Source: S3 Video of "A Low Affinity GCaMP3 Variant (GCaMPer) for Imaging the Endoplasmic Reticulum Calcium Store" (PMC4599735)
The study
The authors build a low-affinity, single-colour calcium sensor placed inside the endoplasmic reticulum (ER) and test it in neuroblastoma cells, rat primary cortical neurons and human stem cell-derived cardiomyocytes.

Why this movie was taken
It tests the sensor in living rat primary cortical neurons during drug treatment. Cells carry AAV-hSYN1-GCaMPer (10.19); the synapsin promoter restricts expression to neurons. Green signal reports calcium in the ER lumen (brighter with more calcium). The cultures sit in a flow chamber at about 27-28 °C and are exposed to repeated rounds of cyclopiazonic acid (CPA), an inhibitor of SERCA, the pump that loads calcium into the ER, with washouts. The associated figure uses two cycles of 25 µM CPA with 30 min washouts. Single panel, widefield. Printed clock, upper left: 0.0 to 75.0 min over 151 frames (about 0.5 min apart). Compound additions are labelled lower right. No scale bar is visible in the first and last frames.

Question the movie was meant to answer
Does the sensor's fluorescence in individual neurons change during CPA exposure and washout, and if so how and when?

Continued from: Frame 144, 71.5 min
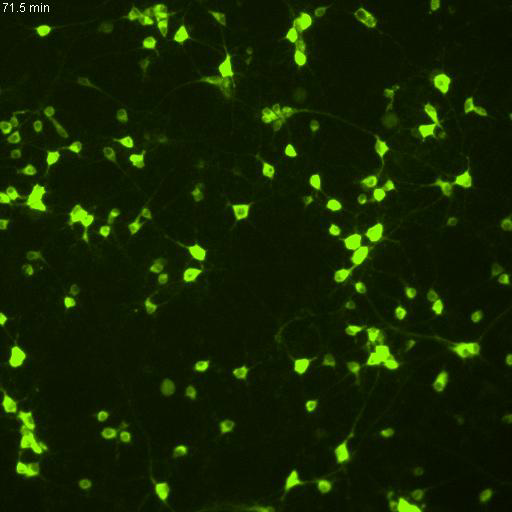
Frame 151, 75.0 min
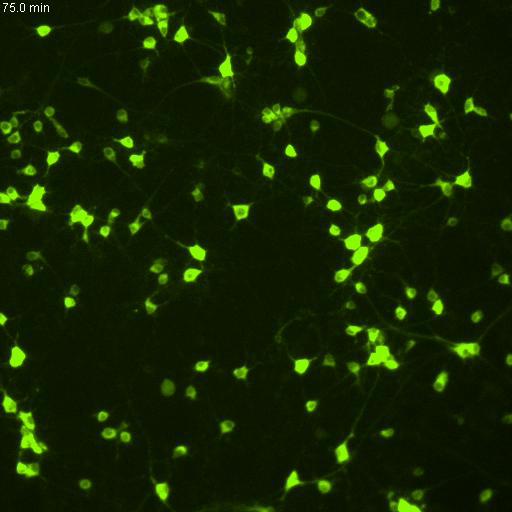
The neurons hold their reloaded ER stores nearly steady to the end of the movie, about 28 minutes after the second CPA label disappeared. GCaMPer in the typical soma changes by less than one percent over these three and a half minutes, including in the central chain, the rosette and its long process, and the isolated polygonal neuron, whose still-visible nucleus makes it a useful check against saturation. The neuron with the thick process still edges upward. SERCA uptake and leak are therefore probably balanced again in most cells, with calcium still crossing the ER membrane in both directions.

Across the movie, individual neurons drained within minutes of each CPA exposure and reloaded during each washout, some only after a further delay. That repeat supports reversible SERCA block rather than bleaching or widespread cell death. Neurons kept much of their order of draining across the two rounds, but their order of reloading was only weakly preserved, so leak or store size may be a steadier cell property than the timing of refilling.

The end point is mixed: about half of the somata finish brighter than they began and more than a third dimmer, and over half finish below their first recovery plateau. Without calibration, this signal cannot show which stores regained their starting calcium level.

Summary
Each neuron's ER calcium reflects a balance between SERCA uptake and leak. GCaMPer was steady in nearly all somata before CPA, consistent with that balance. The first CPA label ran from 6.5 to 11.5 min. From about 9.0 min most somata dimmed, as expected when blocked pumps leave the leak unopposed, and the typical soma had lost half its signal change by about 9.6 min. Some neurons, including the rosette-like cluster, kept draining until about 17.5 min while others began reloading. Refilling was fastest around 24 min, passed the starting level at about 27 min and reached a plateau about a fifth above it by 35 to 39 min.

The second label ran from 41.5 to 46.5 min. Dimming began by 43.5 min but was shallower: the typical soma kept about 60% of its original signal at 46.5 min, against about 45% at the same point of the first exposure. Early drainers recovered partly from about 48 min and then paused, late drainers lost signal until about 51 min or beyond, and the main reload ran from about 56 to 68 min, followed by a near-steady signal to 75.0 min. Calcium lost from the cell must be replaced from outside, probably through store-operated or voltage-gated entry, as in other neurons (PMC5078690, PMC6642203), which this sensor cannot show.

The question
Yes. Of 129 bright bodies measured, 124 lost more than a quarter of their GCaMPer signal in the first exposure, about 2.5 to 3 min after the label appeared. Nearly all fell again about 2 to 2.5 min after the second label. Signal rose during each washout, with half-recovery typically 12 to 14 min after the label disappeared. The frames at 0.0, 11.5, 39.0, 46.5 and 75.0 min show the full sequence. Repetition, recovery, opposite changes in neighbouring cells and nearly steady round bodies argue against bleaching or lamp drift. In human cortical neurons, 25 µM CPA likewise lowers ER calcium reversibly (PMC13317608).

The movie answers direction and timing clearly, but amount only partly. Bright somata approach saturation, the sensor is uncalibrated, drug arrival is not measured, and no vehicle-only control is shown, so leak rates and complete recovery cannot be established.

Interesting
1. Most neurons overshoot in the first washout, by about a fifth, including unsaturated cells, and the second CPA exposure then drains them less deeply. By 75.0 min the picture is mixed, with about half above their starting signal and over a third below. Lingering calcium entry, stronger pumping or a less effective second block could link these. The pattern is clear, the cause uncertain. Vehicle-only imaging, lower exposure and a calcium-insensitive ER marker would help separate biology from sensor or focus changes.

2. Neurons keep their order of draining across rounds (rank correlation about 0.85, and 0.67 among unsaturated cells): the isolated polygonal neuron drains early, the rosette and triplet late. Reloading order is barely preserved (about 0.2). There is no field-wide gradient, but nearest neighbours are more alike than chance, so overlap or local conditions may contribute. I am fairly confident in the order and less so in its cause. Reversing the flow, tracing a dye, and later staining the same cells for SERCA and neuron subtype would test it.

3. Reloading comes in two phases in early-draining cells: a small early gain, a pause, then a faster rise that begins roughly 8 to 15 min after the label disappears. Staged drug clearance is the simplest cause, but returning network firing could add calcium. My confidence in a network role is low. Repeating washout with tetrodotoxin or store-operated channel blockers, alongside a cytosolic calcium sensor, would distinguish them.

